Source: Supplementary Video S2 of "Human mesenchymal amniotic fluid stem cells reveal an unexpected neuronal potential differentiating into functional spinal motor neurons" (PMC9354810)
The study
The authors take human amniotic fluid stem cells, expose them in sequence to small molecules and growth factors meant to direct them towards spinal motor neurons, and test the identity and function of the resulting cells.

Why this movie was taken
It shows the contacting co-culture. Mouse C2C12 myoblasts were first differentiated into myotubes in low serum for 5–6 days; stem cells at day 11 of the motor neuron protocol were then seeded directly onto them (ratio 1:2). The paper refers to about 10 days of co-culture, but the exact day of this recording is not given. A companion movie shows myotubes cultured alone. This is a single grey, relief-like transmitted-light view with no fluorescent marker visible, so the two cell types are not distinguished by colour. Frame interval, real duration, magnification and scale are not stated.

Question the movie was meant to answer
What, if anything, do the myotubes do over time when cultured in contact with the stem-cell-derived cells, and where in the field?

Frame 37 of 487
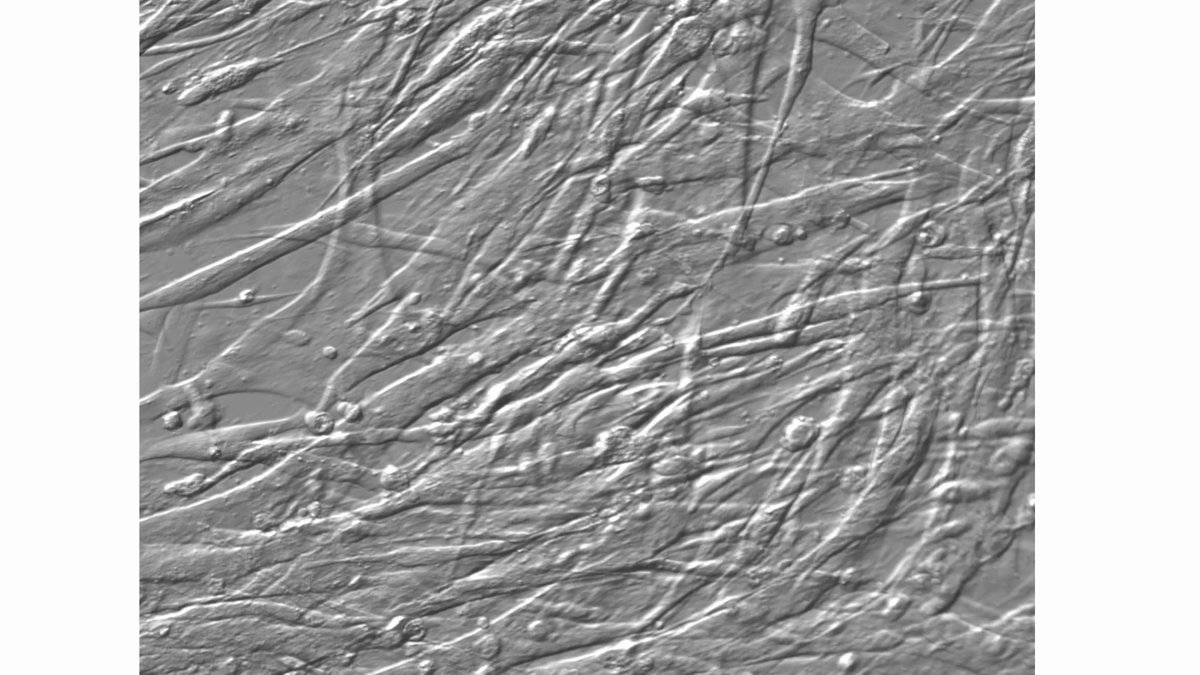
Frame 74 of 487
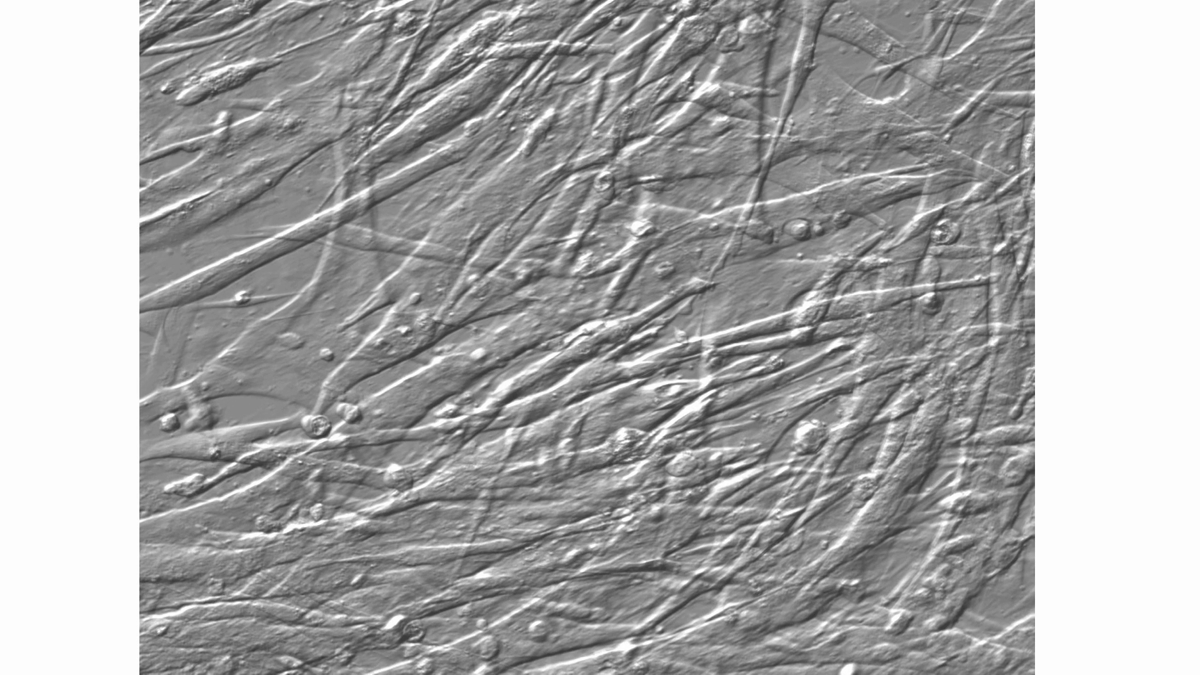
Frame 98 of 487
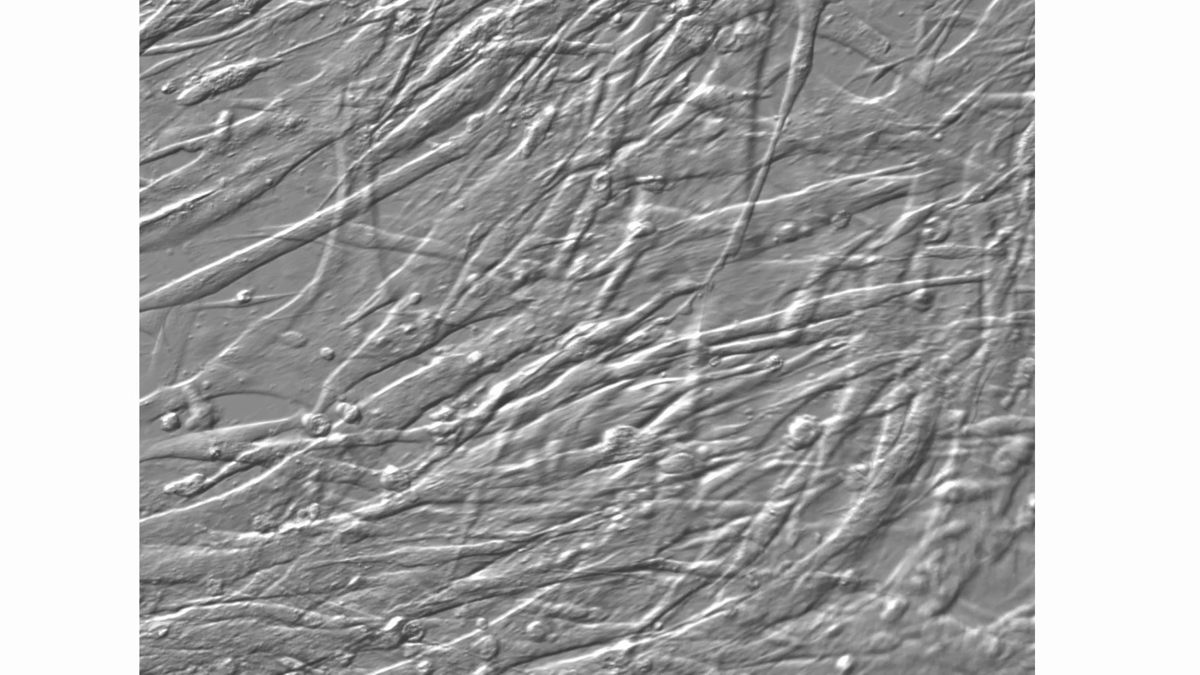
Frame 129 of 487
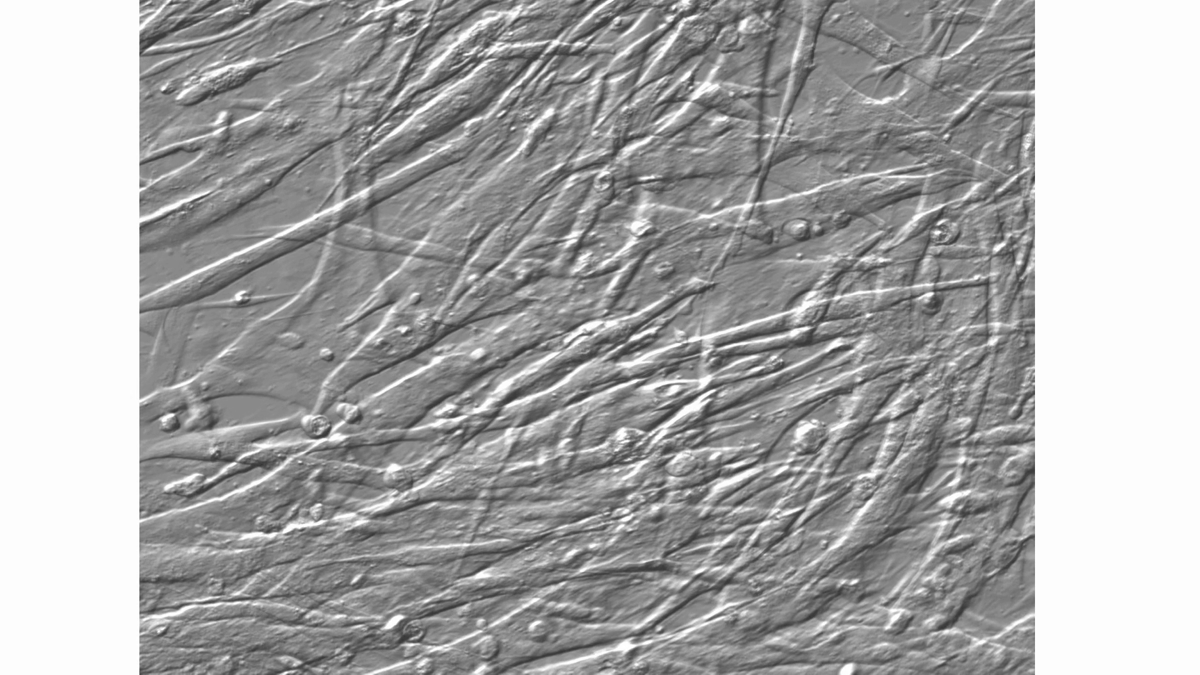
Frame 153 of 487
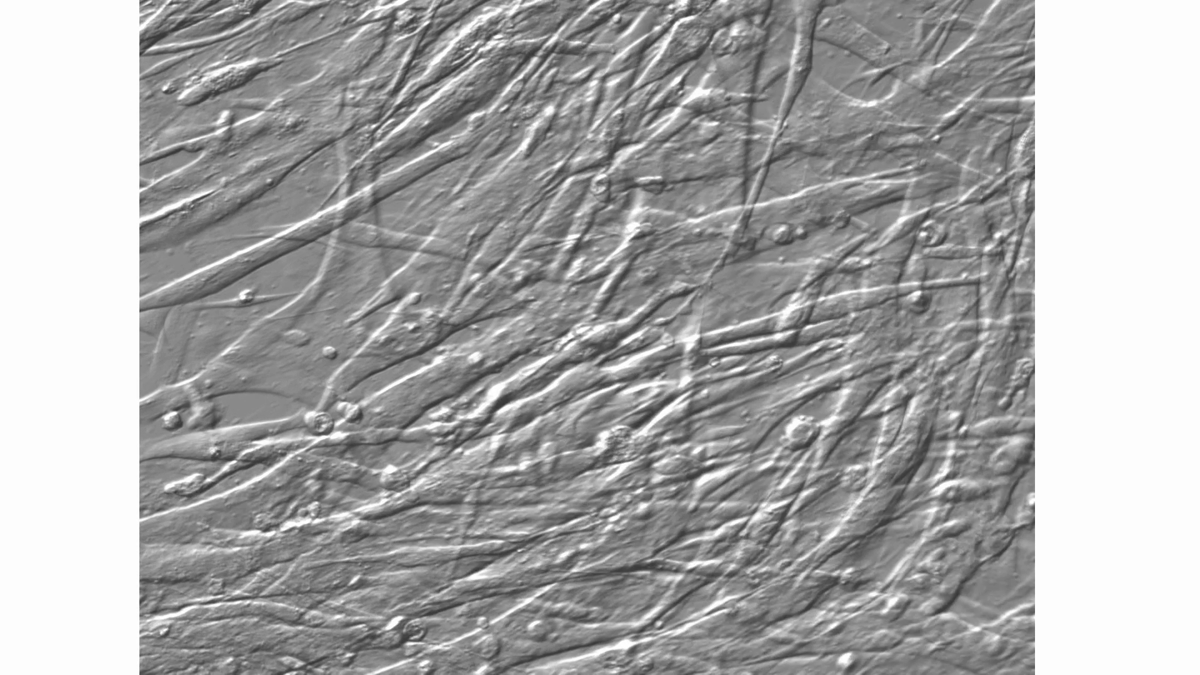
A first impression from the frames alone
The 'early' seventh beat may be wholly or partly a sampling effect, and the precision of the rhythm is overstated. The kymograph moves in blocks about six frames wide, so intervals are counted in whole images. The listed onsets correspond to about 10,10,10,10,10,9,10 images. A strictly regular driver with a period of about 9.86 images would produce that pattern. In support, successive cycles 1 to 6 are caught progressively later: ten images apart, frame 42 is still pulled in, 98 is starting back, 223 is part way back and 341 is further back. The image before the pull also goes from slightly soft (20, 80) to strongly blurred (262, 323). However, cycle 7 resembles cycles 4 and 5 more than a full phase reset would predict, so a somewhat short interval or a dropped image remains possible. Agreement 'to one frame' should read as agreement within about one image, roughly a tenth of the period.

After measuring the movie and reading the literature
The short seventh interval is not simple aliasing
This movie holds only 81 real pictures, so beats cannot be timed to a video frame, yet 1 of its 7 gaps between beats is clearly about 8-9% short, and the file cannot show whether a picture is missing or the culture beat early once.

What cannot be settled comes first: without original timestamps, this file cannot say why one interval is short. One movie with 8 beats and 7 intervals was available, and the control movie has no sheet-wide beats to compare.

Muscle fibres cultured with stem-cell-derived cells pull together eight times. The question was whether the seemingly early seventh pull is a counting effect of coarse sampling.

The coarse sampling is real. The 487 frames hold 81 distinct images, renewed about every 6.06 frames. The control has the same update schedule at 79 of 80 steps, so it belongs to the export. One image is about a tenth of a cycle, and timing 'to one frame' has no meaning. The first reader was right about this, and right that beats 1 to 6 are caught at drifting phases.

The main suggestion, a perfectly regular driver near 9.86 images, does not hold. Each beat is sampled several times on its rise and fall, so it can be timed more finely than one image. A shared contraction shape with a free time for each beat gives intervals of 9.88, 9.83, 10.00, 9.88, 9.77, 9.05 and 10.02 images. A constant period fits about 34 times worse, and one step between beats 6 and 7 recovers most of that. Simulated regular beats return 9.86, never below 9.84, assuming even image spacing. All 4 quadrants show the short interval. Beat 7 is sampled at the phase of beats 6 and 8, not reset to that of 4 and 5.

Two causes remain. A source image may be missing or mistimed: adding one makes all 8 beats fit a 9.91-image period within 0.14. Against this, the deficit is only about 0.82 image relative to the first five intervals, a simulated missing image returns 8.90 and not 9.05, and the resting images show no jump. Alternatively the culture beat early once. Loss early or mid-rest fits poorly, but loss just before the pull and an early beat fit equally well, neither down to the noise. Slow recovery after the previous beat lies between the predictions. I lean only slightly to a missing image, about 50 to 45.

The paper reports strong contraction but no beat timing or frame interval; all four figures were viewed. That camera timing limits beat-interval claims is already published for heart tissue (PMC5968354). This movie supports a near-regular rhythm with 1 anomalous interval in 7. It should not be cited for an early beat or for frame-level precision.

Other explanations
1. A truly early beat, 8-9% of a period, after which the interval returns to normal from the new phase (about 45%). For: rest images change smoothly, and the pixels fit as well as in the best missing-image case. Against: it occurs once in 7 intervals, its size is close to one image, and nothing in the file can test it further.

2. Pure even sampling of a strictly constant period near 9.86 images, the first reader's main suggestion (about 3%). Against: cost 426 versus 12, and simulations never give below 9.84. It would need irregular source timing, which is the leading explanation in another form.

3. A copied or looped segment (about 2%). Matched images of beats 6, 7 and 8 differ by about 1.5-2.9 grey levels, much as those of beats 3 and 4 do (about 1.9-2.8). No exact repeat was found, but compression noise prevents full exclusion.

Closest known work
Nearest opened: PMC5968354 (passages read), optical timing of sinoatrial beats. It says sample-stamp jitter must be small, that 30 Hz video gives only about 6.67% accuracy at 2 Hz, and that software-triggered events such as USB cameras cause erroneous jitter. Same: image timing limits beat-interval claims. Differs: heart tissue, 1 kHz camera. What is left as new is only the application to this one file: 81 distinct images and one interval of undecided cause.

PMC4672046 (passages read): spontaneously contracting myotubes in human stem-cell nerve-muscle cultures; no beat-interval series in the passages read.

PMC8886216 (not opened; title and abstract opening only): video analysis of beating cardiac cultures.

PMC9354810, the source (opened): does not time beats.

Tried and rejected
Constant-period fit: rejected.
Step at each of the other 6 gaps: all far worse.
First template fit failed on a library error and was rerun.
Recovery creep during rest as an independent clock: inconclusive. Cycle 6 creep at its last rest image is 1.70; cycle 7 has 1.35 and 1.94 at its last two rest images. A multi-axis version was collinear and confounded by drift.
Step-signature test: ties the early beat with an image missing just before the pull, and disfavours loss early or mid-rest.
Simulated missing image at a 9.9 period returns 8.90, against 9.05 observed, so period variation of about 0.15 is also needed.
Looped or copied segment: not favoured.
Small extra displacement of the upper right in the rest after beat 5 (images 49-50): seen, not pursued; it shows that source positions or timing are not perfectly repeatable elsewhere either.

